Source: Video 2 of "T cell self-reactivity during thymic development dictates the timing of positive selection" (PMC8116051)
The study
The authors compare developing mouse T cells (thymocytes) carrying transgenic T cell receptors of low (TG6), intermediate (F5) or high (OT-1) self-reactivity, and ask how receptor signalling and maturation proceed during positive selection in the thymus.

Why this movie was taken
It is the OT-1 example, paired with a TG6 movie. Preselection OT-1 thymocytes were loaded with the ratiometric calcium dye Indo-1LR, left to migrate into a selecting mouse thymic slice for 6 h, and imaged in the cortex by two-photon microscopy. Left: maximum z-projection, calcium-high signal magenta, calcium-low signal green. Centre: projection of the calcium-bound/unbound ratio as a heatmap (red high, purple low). Right: plot for the tracked cell of calcium ratio (red) and speed (black dotted, averaged over two intervals) against time point. The caption says an arrow marks time points called calcium-high. One frame per 10 s for 14.3 min by the caption (the plot axis runs to 102 time points); field 68.9 × 49.8 µm, 18 µm deep; scale bar 10 µm. No clock is printed.

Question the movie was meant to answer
How do calcium level and speed of a single OT-1 thymocyte vary over time in a selecting slice, and are they related?

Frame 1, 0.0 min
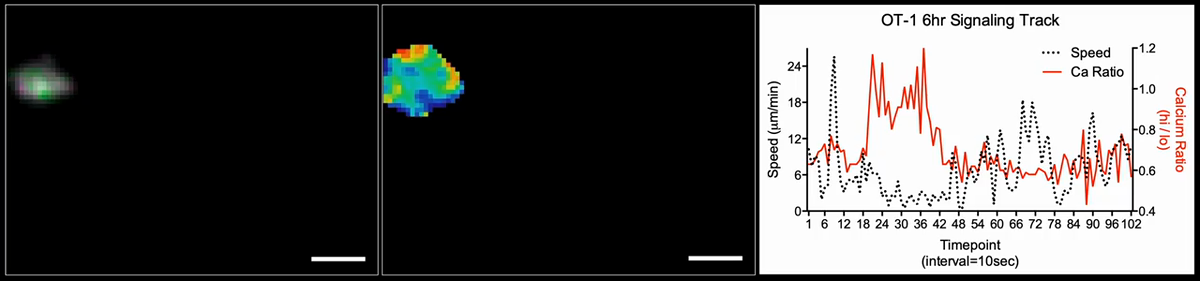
A single preselection OT-1 thymocyte, at the CD4⁺CD8⁺ stage, is surveying the thymic cortex about 6 h after entering a selecting slice. Its fate depends on how its T cell receptor reads self-peptide on MHC class I, displayed mainly by cortical epithelial cells, which are unlabelled here and so invisible. In work on T cells generally, receptor engagement acts through Lck, ZAP-70 and PLCγ1 to make IP3. This empties the ER calcium store and opens Orai channels in the plasma membrane, and the sustained calcium rise drives calcineurin and NFAT. In thymocytes, raised calcium also tends to halt migration, probably prolonging contact with the presenting cell. Indo-1LR reports cytosolic calcium as a bound-to-unbound ratio, so the movie asks whether signalling in this highly self-reactive cell coincides with slowing.

For now the thymocyte appears to be between signals. Most of its body has a low to middling ratio, both dye forms contribute to its signal, no arrow marks it as calcium-high, and the plot starts near 0.65 with a speed of roughly 8–10 µm/min. The high-ratio patches along its margin are probably noise where dye signal is dim, rather than local calcium entry. One still cannot show movement, but its slightly elongated outline would suit a migrating cell.

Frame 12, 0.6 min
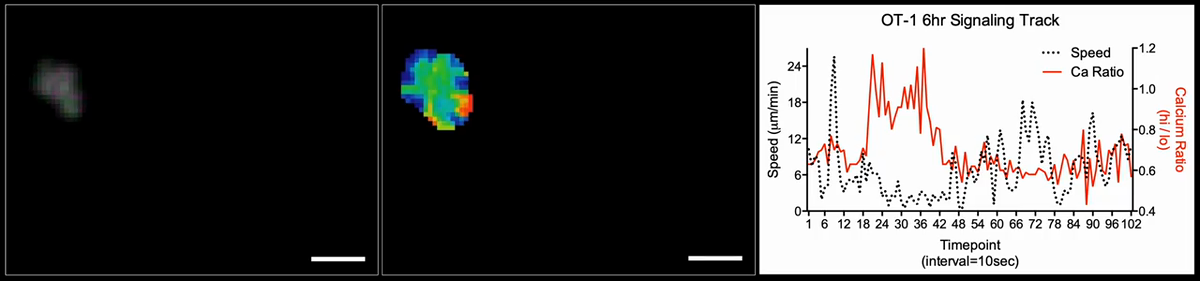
The thymocyte is still scanning the cortex without sustained receptor signalling. It has crept roughly 3 µm further into the field and its long axis has swung round, so the body now extends obliquely. This supports the earlier guess that it is a migrating cell. In lymphocytes generally, such reshaping comes from actin pushing out a new front while myosin II contracts the rear. Here it probably lets the cell probe new stromal surfaces, although the presenting cells cannot be seen.

Cytosolic calcium stays near baseline: the plot gives about 0.65–0.7 for these time points, and no arrow appears. The high-ratio patches jump between sites and last at most a few frames, which supports noise at dim edges over a stable signalling contact. The whole cell has dimmed in both dye forms, probably from a change in depth or shape, and this alone does not mean calcium has changed. The plotted speed dips briefly to about 2 µm/min around time point 5 with no large calcium rise, so not every pause need reflect strong signalling.

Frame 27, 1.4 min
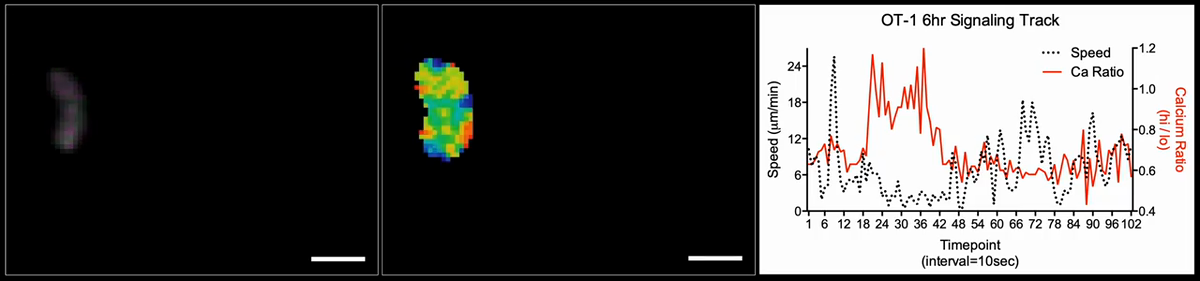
The thymocyte is polarising into a stretched, migratory form, apparently launching its next run through the cortex. It hardly moved at first. Then one end pushed out roughly 6 µm along the long axis while the opposite end advanced only 1–2 µm, so the body lengthened from about 10 to 15 µm and bent slightly. The advancing end is presumably an actin-driven front, and the lagging end a rear that myosin II has yet to pull in. A narrower middle would suit squeezing between stromal cells, though these are unseen.

The plot puts a brief speed peak near 25 µm/min at about this stage. Part of that may come from shape change shifting the cell's measured centre, because it has travelled only about 4–5 µm over the whole interval.

Intermediate ratios now cover more of the body, matching a small plotted rise to about 0.75. No arrow appears, and high patches still shift from frame to frame, so sustained receptor signalling is not evident.

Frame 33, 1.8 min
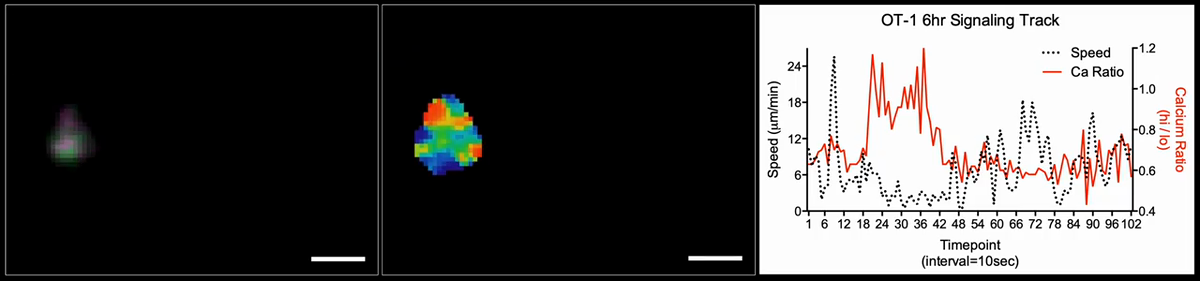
The thymocyte completes its stretch by drawing one end in. It held its elongated form at first, then shortened within a single step from about 16 to 12 µm. The narrow end moved in roughly 6 µm, the opposite end advanced only 2–3 µm, and the cell rounded up into a teardrop. This fits a rear being hauled in, probably by actomyosin contraction, although withdrawal of an unsuccessful protrusion would look similar. The brightest part of the cell has hardly moved, so this is more recoil than travel, and the plotted speed falls steeply from its peak to a few µm/min around here.

Receptor signalling still looks unsustained. The plot stays near 0.7, the main body has shifted to lower ratios, and no arrow appears. A high-ratio patch at the tapering end grew over two frames, with calcium-high signal seen there too. This could be brief local calcium at a contracting rear, but the thin, dim tip makes the ratio unreliable. The slowing here again comes without a cell-wide calcium rise.

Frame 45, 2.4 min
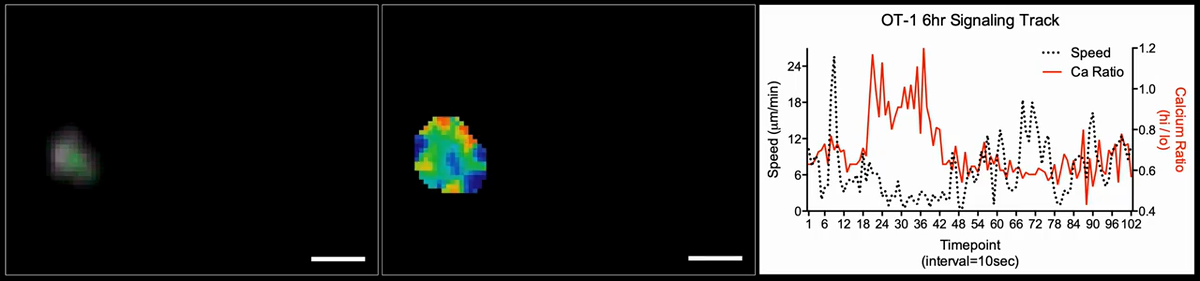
The thymocyte finishes rounding up and then creeps on slowly, still migrating rather than arrested by receptor signalling. The tapered end kept drawing in until the cell was nearly round, and by the end the cell had stretched slightly again along an oblique axis. Its body moved about 4 µm away from the tapered end, with both edges shifting. This favours the earlier reading of that end as a rear being hauled in rather than a failed protrusion. The pace, about 6 µm/min, agrees with the plotted 3–6 µm/min. Modest actin-driven pushing at the front and myosin II contraction behind probably sustain it.

Cytosolic calcium remains at baseline, with the plotted ratio near 0.6–0.65, slightly lower than before, mostly low to middling ratios across the body and no arrow. The high-ratio patch at the tapered end vanished, returned and shrank, which weakens the idea of a local calcium rise there. The cell has therefore slowed from its earlier peak without detectable sustained signalling.

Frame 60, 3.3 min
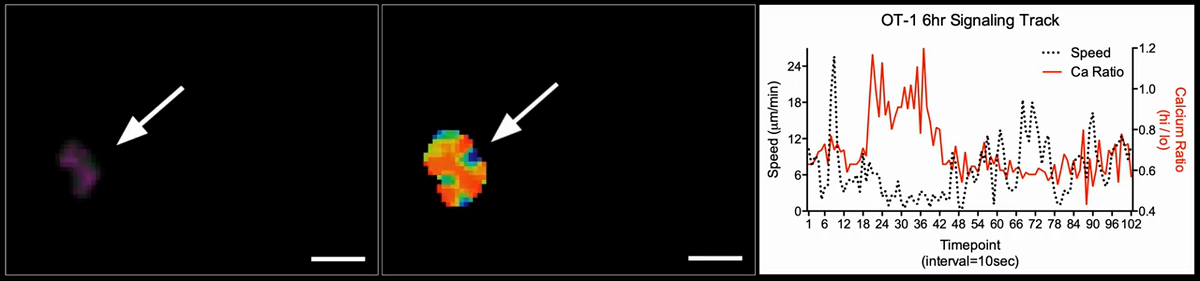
The thymocyte has abruptly entered a calcium-high state, probably because its T cell receptor has engaged a self-peptide–MHC class I ligand strongly enough to trigger store release and Orai entry. Up to about 3.0 min the body stayed at low to middling ratios. Then the ratio rose first across much of one half, and 10 s later across nearly the whole cell, where the first arrow appears. The plot agrees, jumping from about 0.65–0.7 to above 1.1 near time point 21. The cell is dim, but the rise fills its body and the calcium-low dye signal is largely lost, unlike the earlier edge flicker. The uneven start may be noise, so it does not locate a contact.

The cell had already stalled in the image plane. It advanced about 2 µm, near 6 µm/min, until 2.8 min, then less than 0.5 µm net in the next 30 s while elongating and becoming more compact. This stall began about 20 s before the ratio rose, so it may reflect first contact with a presenting cell, or an ordinary pause. Plotted speed is still roughly 6–8 µm/min, perhaps because it counts movement in depth, so when forward movement really ended remains open.

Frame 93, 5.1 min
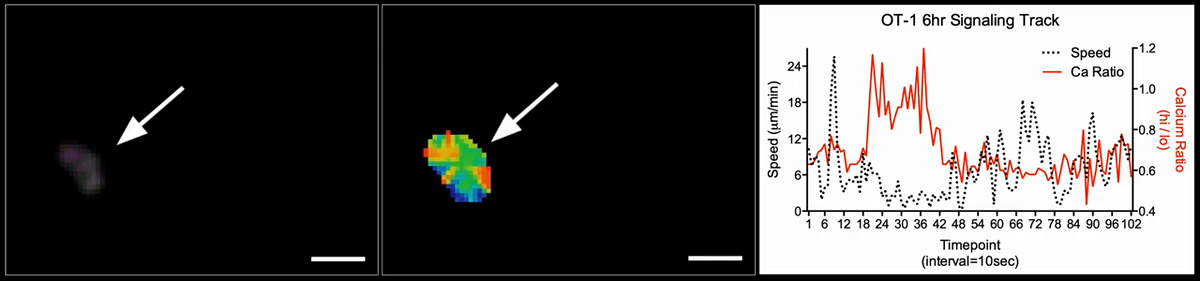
The thymocyte is now clearly arrested while its calcium stays high. Its centre shifted by no more than about 1 µm in nearly two minutes. Plotted speed falls from about 6 to 2.5 µm/min near 3.7 min, about 40 s after the ratio began to rise, and then stays mostly at 1–3 µm/min with one brief rise to about 5. In the image plane, however, the cell had stopped advancing before the rise, so this movie does not settle whether calcium came first. In thymocytes meeting a negatively selecting peptide, calcium entry and stopping occur together within 30 s (PMC3660248). Calcium may hold the cell at a presenting cell here, with receptor-triggered adhesion also contributing. It still changes shape, rounding up and then narrowing obliquely, so its cytoskeleton stays active without net travel.

Calcium fluctuates rather than simply decaying. The plot dips to about 0.86, and high ratios then refill nearly the whole cell at 3.8 min, with a second peak above 1.1. After that it stays mostly at 0.8–1.0, still over the 0.65 baseline, and the arrow persists. Renewed receptor signalling or cycles of store release and Orai-supported entry would fit. The low-ratio areas keep moving in this dim cell, so they do not map local signalling.

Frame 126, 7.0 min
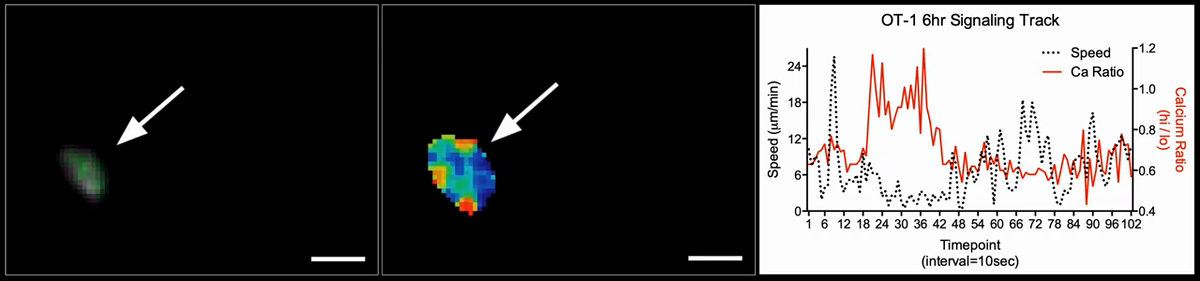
The thymocyte's calcium signal surges again and then shuts down, ending an episode of nearly four minutes. High ratios fill much of the cell at about 5.6 min, fall back for one 10 s step, and return across most of it by about 5.9 min, matching plotted peaks near 1.1 and 1.2 with a dip below 0.8 between them. Over the next minute the plot falls to about 0.7–0.8, lingers there, and drops to near 0.65, as low ratios take over most of the body and calcium-low dye signal returns. These late peaks add to the picture of fluctuating or renewed receptor signalling, though single peaks are noisy. The fall probably means that receptor input has weakened, so Orai entry wanes while SERCA and PMCA pumps clear cytosolic calcium.

The cell has not yet left: it drifted only about 1 µm in two minutes, with plotted speed at 1–3 µm/min. Arrest therefore holds through the calcium fall, perhaps because adhesion must be released or polarity rebuilt. It rounded up during the surge, then lengthened, possibly early repolarisation. The arrow persists as calcium nears baseline.

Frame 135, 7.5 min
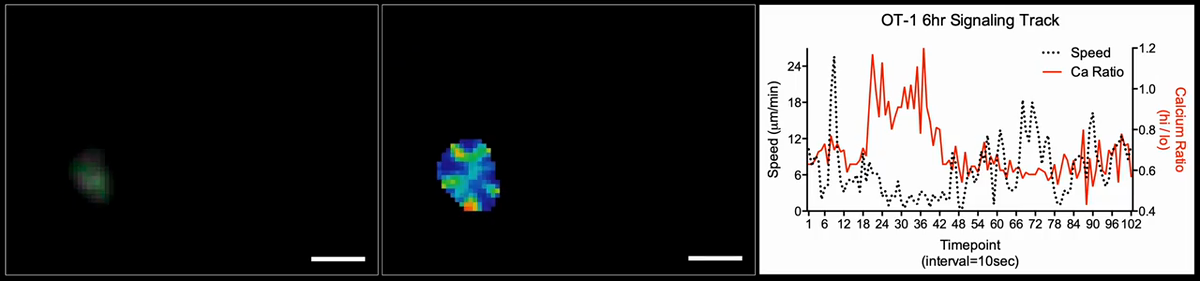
The thymocyte has now left its calcium-high state but has not resumed migration. The arrow is gone from 7.1 min, just after the plotted ratio settles near 0.65, its value before the episode, and low to middling ratios fill most of the body. The high patches again move between edge sites, as they did before the episode, so nothing points to a persistent local signal. Pumps have probably matched cytosolic calcium to resting entry, though weak receptor signalling below what Indo-1LR detects could continue, and downstream changes such as NFAT or ERK activity would not be visible.

The cell drifts only about 1–1.5 µm in 30 s, matching the plotted 2 µm/min, so arrest has outlasted the return to baseline. Maintained adhesion or slow rebuilding of polarity remains plausible. The cell has become slightly shorter and rounder rather than extending a front, so my suggestion of early repolarisation at 7.0 min is not supported yet.

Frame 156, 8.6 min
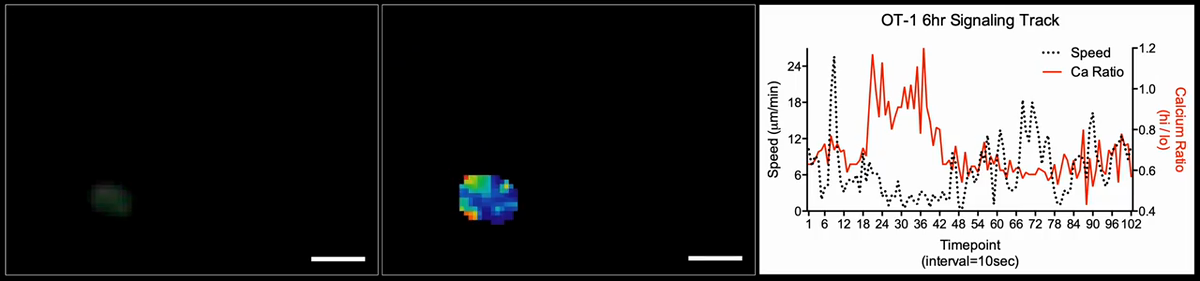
The thymocyte is coming out of arrest, though in a stop-and-start way rather than a smooth run. After about 10 s of little movement, the whole body shifted roughly 3 µm in one step. It then stayed almost still until about 8.3 min and crept on at around 6 µm/min, travelling about 5.5 µm in all. The plot shows the same sequence: a spike near 10 µm/min, almost zero, then a rise. Adhesion to the presenting cell is probably being released while actin polarity is rebuilt, so early pushes do not yet persist. The long axis has also swung toward the direction of creep and the cell is compact, but no clear front has formed.

Cytosolic calcium stays near baseline, at about 0.55–0.7 on the plot. Around 8.1 min intermediate to high ratios spread across the body, but they recede within 10 s and no arrow appears, so this is noise or a very brief fluctuation. Motility therefore recovers roughly a minute after calcium falls, consistent with calcium helping to hold the stop.

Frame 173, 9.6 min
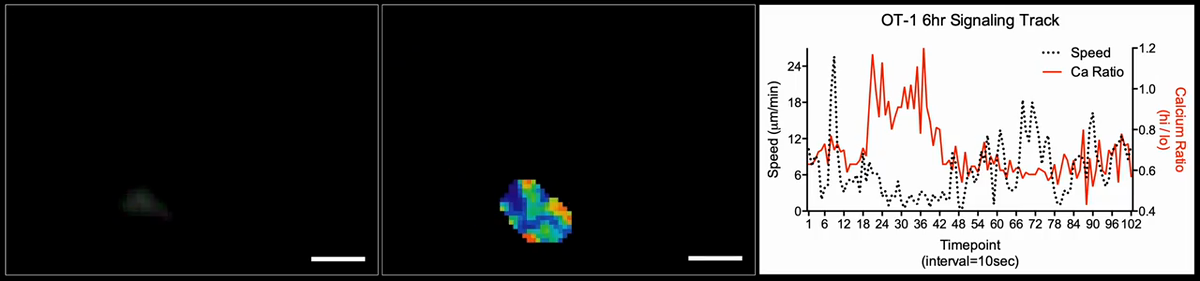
The thymocyte has resumed directed migration, so the stop after its calcium episode was reversible. It moved about 9 µm in the minute, covering about 3 µm in the first 30 s and roughly 6 µm in the second, in line with plotted speed climbing to around 12 µm/min. The cell was compact until about 9.2 min, then tapered and lengthened obliquely in its direction of travel. Its rear followed by about 7–8 µm, so this is real translocation, unlike the mostly elastic stretch and recoil near 1.4–1.8 min. The clear front missing at 8.6 min has probably now formed, with actin pushing ahead, myosin II drawing up the rear and adhesions being released.

Cytosolic calcium shows no sustained rise: the plot fluctuates around 0.6–0.75 and no arrow appears. A high-ratio patch grew at the rear to 9.2 min and then vanished as others appeared toward the front, so it is probably dim-edge noise, though brief local calcium cannot be excluded. Faster movement at near-baseline calcium fits release from a calcium-linked stop, though one cell cannot prove cause.

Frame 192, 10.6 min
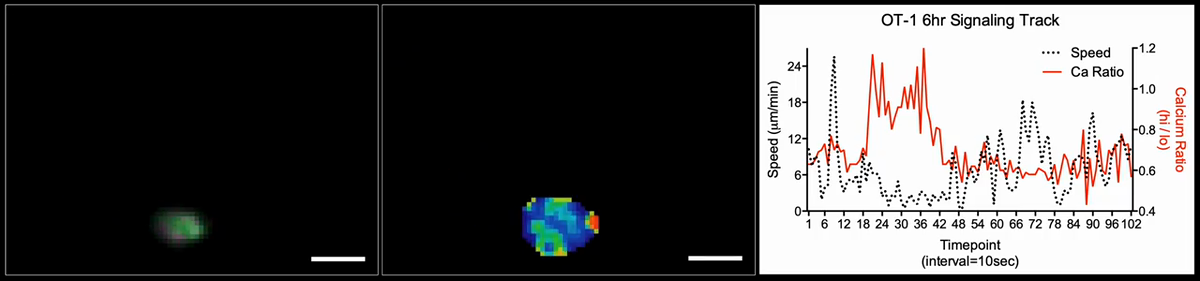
The thymocyte is migrating in bursts. Its run broke off for about 30 s and then restarted, and the pause came without a sustained calcium rise. The body shifted only about 1 µm until 10.1 min, keeping its oblique, elongated form, then advanced roughly 4 µm in two steps, for about 5 µm in all. The plotted speed likewise dips close to zero near time point 60 and rebounds to about 13 µm/min. This pause probably reflects loss and rebuilding of an actin-rich front, or an obstacle in the unseen stroma, rather than a receptor-driven stop. It was also far shorter than the calcium-linked arrest.

On restarting, the cell became more compact and its long axis swung round, so it probably repolarised onto a slightly new heading. Cytosolic calcium stays near baseline, at roughly 0.6–0.65. A large high-ratio patch at the front at 9.7 min lasted one frame, so it is no evidence of renewed signalling. As both dye signals brighten, the low-ratio reading across most of the body becomes more trustworthy.

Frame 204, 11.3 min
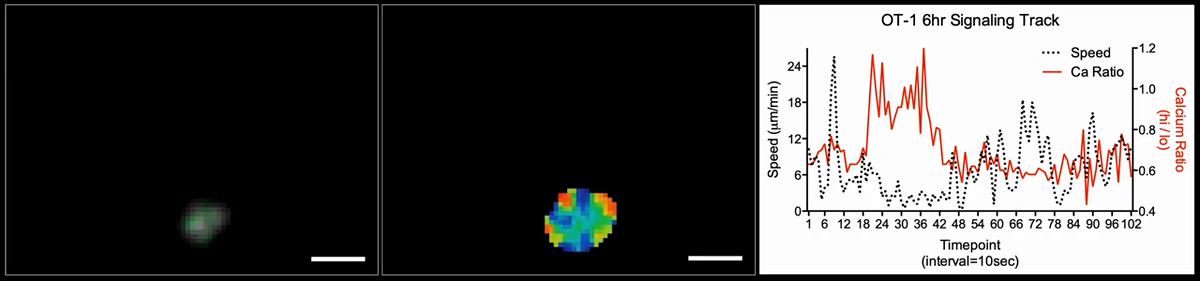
The thymocyte keeps migrating through the cortex, reorienting again before it starts to speed up. It first drew in from an elongated form to a nearly round one by about 10.9 min with little net travel, then advanced roughly 1 µm per step. Its longest step came last, as the body stretched obliquely toward its heading. It covered about 4 µm in all, near 6 µm/min, and the plot likewise shows a low-speed stretch around 4 µm/min before a steep climb at about this stage. Shortening followed by extension suits the rear catching up before actin pushes out a new front, as in its earlier bursts.

Receptor signalling stays undetectable at the whole-cell level: the plot is near 0.6 and no arrow appears. Intermediate ratios spread over more of the body, and high patches appear at the margin, including the leading side at the end, but they are small and shifting. As the cell dims again, they are probably noise. This slow phase therefore looks like repolarisation, not a second calcium-linked stop.

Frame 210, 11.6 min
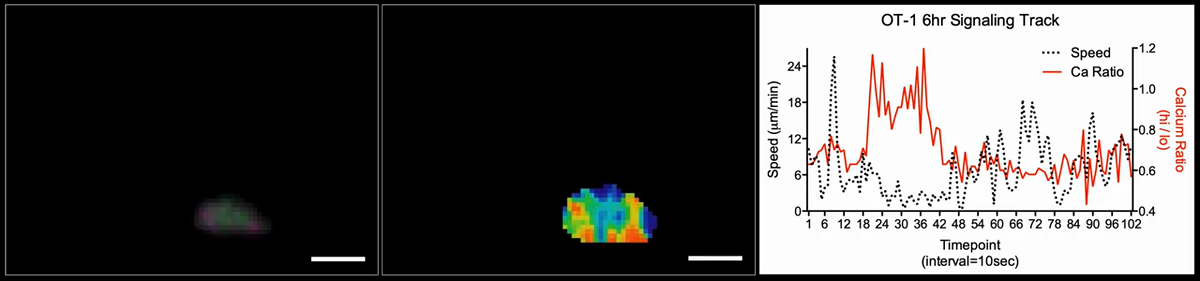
The thymocyte has launched a fast burst of migration, with its front running ahead of its rear. Its leading end advanced about 4 µm and then 3 µm in successive steps, while the rear followed by only 2–3 µm in total. The body therefore lengthened from roughly 9 to 14 µm and its long axis swung toward the heading. Actin assembly is presumably driving the now-tapered front before myosin II has hauled in the rear. The plotted speed of about 12–18 µm/min therefore partly reflects stretching. The rear's advance makes this more than the elastic extension near 1.4 min, but only its further catch-up would confirm a sustained run.

Sustained receptor signalling is still not evident: the plot stays near 0.6 and no arrow appears. Intermediate ratios were fairly even at 11.5 min, then high patches spread at both ends and along one flank, with some calcium-high signal at the ends. That lasts one frame in a dimming, thinning cell, so noise is likelier than calcium entry, though a brief local rise remains possible.

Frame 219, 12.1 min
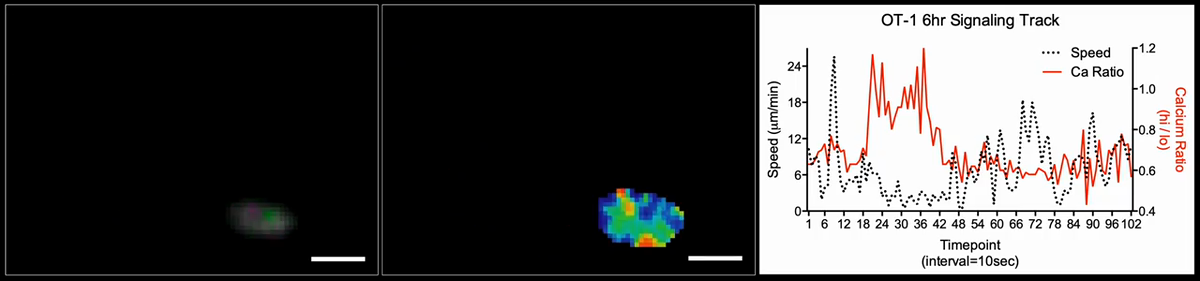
The thymocyte has turned its stretch into a sustained run, because the rear is now catching up with the front. Over 30 s the trailing end moved about 6 µm and the leading end about 5 µm, shortening the body from roughly 14 to 12 µm along a nearly constant axis. This is the catch-up the 11.6 min note was waiting for. Rear steps lengthened from about 1 to 3 µm, as expected if myosin II contraction and adhesion release now keep pace with actin assembly ahead. Net travel of about 5 µm, near 11 µm/min, roughly fits the plotted 10–18 µm/min.

Whole-cell calcium stays low while the cell moves fast, at about 0.6 on the plot with no arrow. The high-ratio area at the rear persisted until 12.0 min, then was gone 10 s later. Brief calcium at the contracting rear is possible, but the dim edge makes noise likelier. A more even low-to-middling body gives no sign of renewed receptor signalling, so the cell is probably surveying again.

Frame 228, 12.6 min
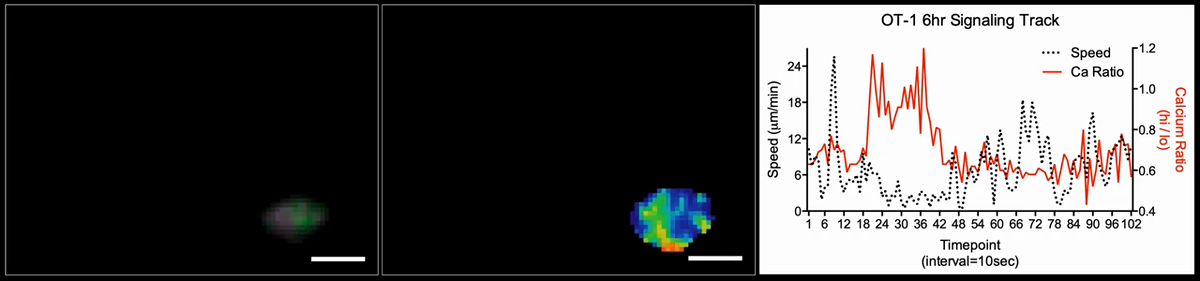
The thymocyte sustains its run through the cortex, with its rear and front now advancing together. It travelled about 6 µm in 30 s on a nearly constant heading, and both ends gained roughly 5–6 µm, so little of this is stretch. The pace, near 12 µm/min, fits the plotted 7–12 µm/min. Extension and retraction seem roughly balanced, probably because actin assembly at the front is matched by myosin II contraction and adhesion release behind. Its steps shorten slightly, from about 2.5 to 1.5 µm, and the cell ends a little rounder, perhaps the start of another slowdown.

Whole-cell calcium stays low, at about 0.55–0.6 on the plot with no arrow. A high-ratio patch recurs on one flank as the cell travels. Local calcium there is possible, but the dim margin makes a ratio artefact likelier. The higher ratios in the rear half appear only in the last frame, so they do not show renewed receptor signalling.

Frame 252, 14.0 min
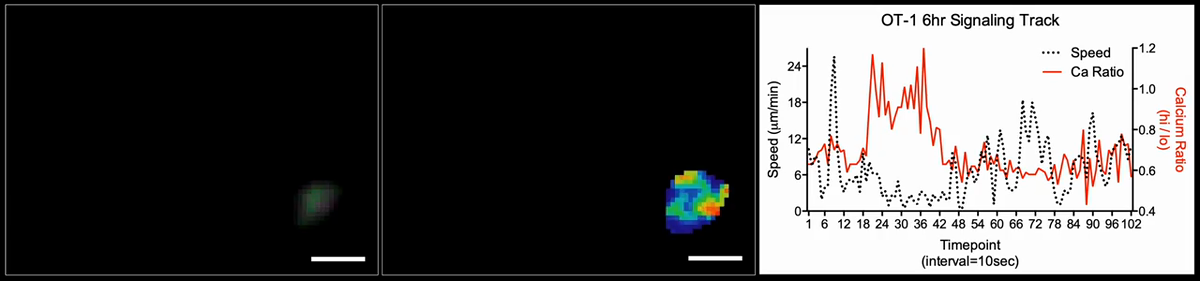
The thymocyte slows almost to a stop and then begins to move again, extending the burst-and-pause pattern it has followed since its calcium episode. After about 12.6 min its steps shrank, and between 12.9 and 13.8 min it travelled only about 1.6 µm, near 2 µm/min. It then advanced roughly 1 µm in its last step, for about 5 µm in all. The plot agrees, with speed dipping to a few µm/min or less before recovering. This supports the slowdown suspected at 12.6 min. The body also became more compact and then lengthened obliquely as it moved off, probably because the actin-rich front was lost and rebuilt on a new heading.

Around 13.3 min higher ratios spread across much of the cell, but by 13.5 min they had shrunk to one edge, and no arrow appeared. The plot fluctuates near 0.55–0.7. A brief calcium rise is possible in this dim cell, but noise is likelier, so pausing again needs no sustained receptor signal. The only prolonged arrest seen so far accompanied sustained high calcium.

